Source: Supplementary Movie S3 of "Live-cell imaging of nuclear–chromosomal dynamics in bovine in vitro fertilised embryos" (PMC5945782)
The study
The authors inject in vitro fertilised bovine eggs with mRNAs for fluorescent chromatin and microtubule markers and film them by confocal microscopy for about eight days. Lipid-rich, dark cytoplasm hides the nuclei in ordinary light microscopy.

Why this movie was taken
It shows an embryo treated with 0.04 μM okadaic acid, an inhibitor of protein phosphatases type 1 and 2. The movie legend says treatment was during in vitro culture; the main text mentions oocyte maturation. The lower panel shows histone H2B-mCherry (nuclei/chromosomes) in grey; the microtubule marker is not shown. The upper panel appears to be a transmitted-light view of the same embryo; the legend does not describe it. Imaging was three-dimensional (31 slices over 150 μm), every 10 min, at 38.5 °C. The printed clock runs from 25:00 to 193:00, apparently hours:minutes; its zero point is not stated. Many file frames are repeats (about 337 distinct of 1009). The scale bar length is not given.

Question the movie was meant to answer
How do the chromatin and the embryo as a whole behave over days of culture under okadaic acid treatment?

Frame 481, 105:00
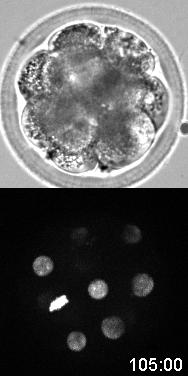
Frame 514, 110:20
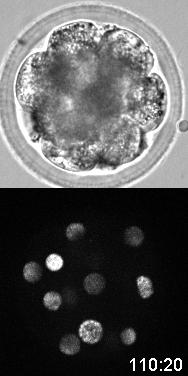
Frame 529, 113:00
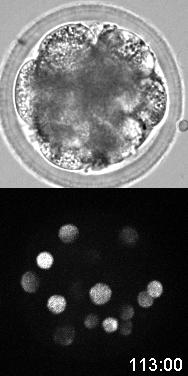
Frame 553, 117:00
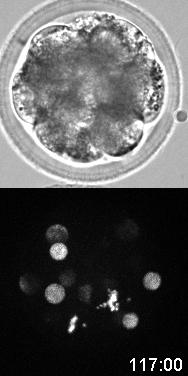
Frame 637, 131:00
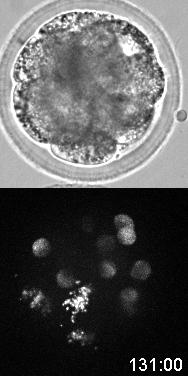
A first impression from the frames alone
Chromosomes scatter, regather, scatter again, then stay condensed for about 15 hours. This cell's chromatin scattered at 116:20, drew back into a bar by about 119:00–121:00, then broke into dozens of bright dots by 127:00. Condensed dots remain in this area until about 142:00. The first scatter came within about an hour of condensation, which is early for cohesion fatigue. The regathering implies that pulling forces were still acting. A condensed state lasting about 15 hours is what failed mitotic exit would look like, and exit is the step that needs PP1/PP2A. Earlier mitoses in this embryo decondensed within about 40 minutes of anaphase. Early scatter plus late non-exit may be two different defects. Mitotic death is the main alternative. Shifting cells mean the late dots may not all come from one cell.

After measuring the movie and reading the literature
Cattle embryo cells stuck dividing lose chromosome order
In one drug-treated cattle embryo, two of ten cell divisions followed lined up their chromosomes, did not separate them, and after about six to seven hours let them fly apart, while six other divisions in the same embryo finished normally.

First, the limits: this is one embryo, and whether the dots are single chromatids, and whether a spindle or checkpoint is active, cannot be tested in this movie. What can be tested is timing, shape and number.

The first reader described one cell that scattered its chromosomes, regathered, scattered again and stayed condensed for 15 hours. The first scatter was misread. Cell A has a round nucleus at 115:20, separate chromosomes at 115:40 and its first tight plate at 119:00. That is the ordinary opening of mitosis, slowed to over three hours; neighbour B needed about 40 minutes.

A then fails to start anaphase and bursts into dots at 126:00-127:20, about seven hours after aligning. B holds a plate from 115:00 to 120:40 and disperses by 121:40. B looks compact again at 125:40-126:40 and disperses once more, an order that holds when thresholds are set on B's own brightness. If any cell did scatter-regather-scatter it is B, in projection only.

Of ten mitoses followed between 104 h and 145 h, six finished, two (A, B) held a plate for hours and burst, and two (D, F) failed differently, losing their plates in one to two hours. In untreated S4, seven of seven clear plates resolved within about an hour. So the drug bath did not block exit in every cell, and A and B stop before anaphase; a simple failure of exit fits poorly.

After 131:40 A and B overlap, so '15 hours in one cell' cannot be shown. The pair stays condensed for about 27-28 hours from nuclear breakdown. Near 143 h the dots become fewer and wider, then rounded and dimmer: probably exit without anaphase, though death is not excluded.

For A and B the closest match is chromosome scattering after prolonged metaphase in human cells: 362 +/- 62 min to scatter in RPE1, then 10-25 h in mitosis. I give this 60%. Against it are the quick failures of D and F, A's later timing and B's regathering. Loss of centromere protection, known from bovine SGO1 depletion, could explain D and F better.

The authors mark these clusters as severe abnormal segregation in Supplementary Fig. S1 and report it in 20/26 treated and 9/22 control embryos; the control rate means the drug's role here is inferred. I found no timing or fate in the passages read. This is a known process in a new setting. The next step is the z-stack of B from 121 to 128 h.

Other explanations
1. Failed mitotic exit because PP1/PP2A is inhibited (first reader), 10%. For: drug target. Against: A and B stop before anaphase; 6 of 10 mitoses in the same bath finish; the chromatin eventually rounds up. In human cells okadaic acid (0.5-1 uM) did not affect resolution of checkpoint inhibition of cyclin B degradation; the dose here is 0.04 uM.
2. Direct loss of centromere protection (shugoshin-PP2A), 17%. For: bovine SGO1 depletion gives scattered, hypercondensed chromatids; D and F lose their plates within 1-2 h. Against: A and B keep tight plates for 6-7 h.
3. Death during mitosis, 8%. For: bright spheres at upper left after about 142-146 h, embryo fails later. Against for A and B to 142 h: chromosome-sized dots that keep reshaping. No death marker, so the final fate is open.
4. Overlap, depth or plate rotation, 5%: can explain later shape changes in D, F and possibly some in B, and the mixing after 131:40; cannot explain A's burst.

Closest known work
Nearest: PMC3149067 (opened): human cells held at metaphase scatter chromosomes (RPE1 362 +/- 62 min after nuclear breakdown), persist 10-25 h, then exit into two or three masses or die. Same sequence; single chromatids and checkpoint shown there, not here. Left as new: it appears in 2 bovine embryo cells under okadaic acid, with one possible regathering.
PMC3760824 (opened in passages): bovine SGO1 depletion causes premature chromatid separation in fibroblasts and poor embryo development; no live plate-hold timing.
PMC10965688 (opened in passages): mouse zygote/2-cell checkpoint is weak; low-nocodazole arrest up to 10 h. Here, later-stage bovine cells stay condensed over 24 h.
PMC5800904 (opened in passages): okadaic acid and checkpoint control of Cdk1 in human cells.
PMC3492190, PMC6770151 (abstracts only): APC/C inhibition, cohesion fatigue and arrest.
PMC5945782: source, opened.

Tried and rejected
Whole-embryo dot counting: scores texture in round nuclei (about 31-48 'dots' before the scatter). Brightness over time: display appears rescaled per frame. First B measurement used a fixed threshold and lost dim pixels (for example 1.6 px spread at 121:20), so it was repeated with B's own thresholds, which gave larger values but the same order. Separating A from B after 131:00: abandoned. A at 126:40 dims in one frame and is unreliable. Tested as a third example: F arrests but breaks its plate in about 2 h without a wide cloud, so it does not support the 6-7 h timing. S2 as an untreated counterpart: a few large fragments and about 3 h of condensation before micronuclei, not a lasting cloud.

